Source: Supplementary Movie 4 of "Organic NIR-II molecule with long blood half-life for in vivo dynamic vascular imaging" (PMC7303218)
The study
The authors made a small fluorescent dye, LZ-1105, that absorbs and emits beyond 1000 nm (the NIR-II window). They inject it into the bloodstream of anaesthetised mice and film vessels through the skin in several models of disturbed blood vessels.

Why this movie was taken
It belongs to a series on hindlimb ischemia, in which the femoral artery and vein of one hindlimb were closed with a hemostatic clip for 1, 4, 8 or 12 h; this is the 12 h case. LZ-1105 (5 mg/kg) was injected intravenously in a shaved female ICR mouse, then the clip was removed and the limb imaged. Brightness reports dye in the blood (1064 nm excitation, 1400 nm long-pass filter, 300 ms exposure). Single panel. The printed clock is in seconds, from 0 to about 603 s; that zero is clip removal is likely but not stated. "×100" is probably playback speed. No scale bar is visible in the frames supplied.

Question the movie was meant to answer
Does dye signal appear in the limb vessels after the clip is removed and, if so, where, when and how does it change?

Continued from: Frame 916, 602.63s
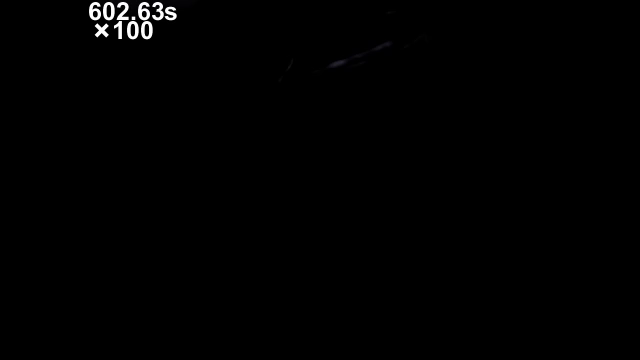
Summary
The femoral artery feeds the mouse hindlimb and the femoral vein drains it. After 12 h with both clipped, injured endothelium, swelling and clotting may hinder reflow even once the trunk is reopened. LZ-1105 marks dyed blood. None was detectable before about 130 s. Dye then entered from side branches at two junctions (132 and 137 s) and ran toward the vessel's wide end, so one branched vessel was continuous by about 147-150 s. This is how a vein drains. Until about 342 s, dyed blood accumulated at the wide end. The visible end crept slowly the other way, from about a sixth to about half of the distance between the junctions past the fork. A parallel companion channel became clear by about 320 s, and a streak beyond the tip was linked to it by 332-334 s. From about 345 s signal fell abruptly: the streak was gone by about 350 s, and the tip drew back to the fork by 371 s although the limb did not visibly move. The wide part lost its saturated core and was nearly gone by about 524 s. At 603 s only a weak midsection and traces remained; these kept fading and were undetectable by about 1250 s. The recording runs to about 1576 s without any return of signal in these vessels. Visible reperfusion was therefore late, limited and temporary, although loss of signal does not prove that flow stopped.

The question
Largely answered for where and when. LZ-1105 signal does appear: it is absent through 129 s and present from 132 s. It fills a short branched vessel, then a thin companion channel. Most of the imaged tissue never shows signal. Brightness grows at the wide end until about 342 s, then recedes to nothing over the next 15 minutes. The first filling shows flow toward the wide end, which makes the main vessel probably a vein. The companion filled outward, as an artery would, but less clearly. Neither type is labelled. The shorter-clip movies of the series look very different. After 1 h dye is visible within about 6 s and runs down the leg within about 30 s. After 4 h it is well down the leg by about 70 s; both are still brightening when they end. After 8 h vessels near the trunk are lit from clock zero and remain bright to 1855 s, though dye takes about 20 minutes to reach far down the limb. This supports worse reflow after 12 h, but these are single recordings, so the difference may partly be between animals or views. The movie does not settle whether clock zero is clip removal, or whether the fading reflects stopped flow, outflow, vessel depth or illumination. A faint haze at the field edge after about 510 s and a faint arc far from the vessel at about 720-990 s cannot be assigned to a vessel.

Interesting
1. The vein-like vessel fills about three minutes before its companion, the reverse of normal arterial-first filling. Collaterals or deep arteries might feed the veins while the main artery is still shut. I am fairly confident of the early flow direction, less of the vessel types. Laser speckle or Doppler imaging, then artery and vein staining of the same limb, would test this.

2. From about 345 to 371 s the tip retracts and several vessels dim, while branches, which serve as landmarks, stay in place. A sudden loss of supply, spasm, or vessels rolling deeper could do this; confidence in the cause is low. Repeating with a fixed limb, depth-resolved imaging and a local vasodilator would help separate these.

3. The wide end goes dark before the midsection, leaving an isolated remnant. Renewed blockage could trap dyed blood there, as in delayed no-reflow. LZ-1105 is reported to bind fibrinogen (PMC8358314), so some remaining signal might even mark forming clot; this is a guess. A second dye injection at 600 s, a reference fluorophore for illumination, and histology for platelets and fibrin, with or without anticoagulant, would test it.

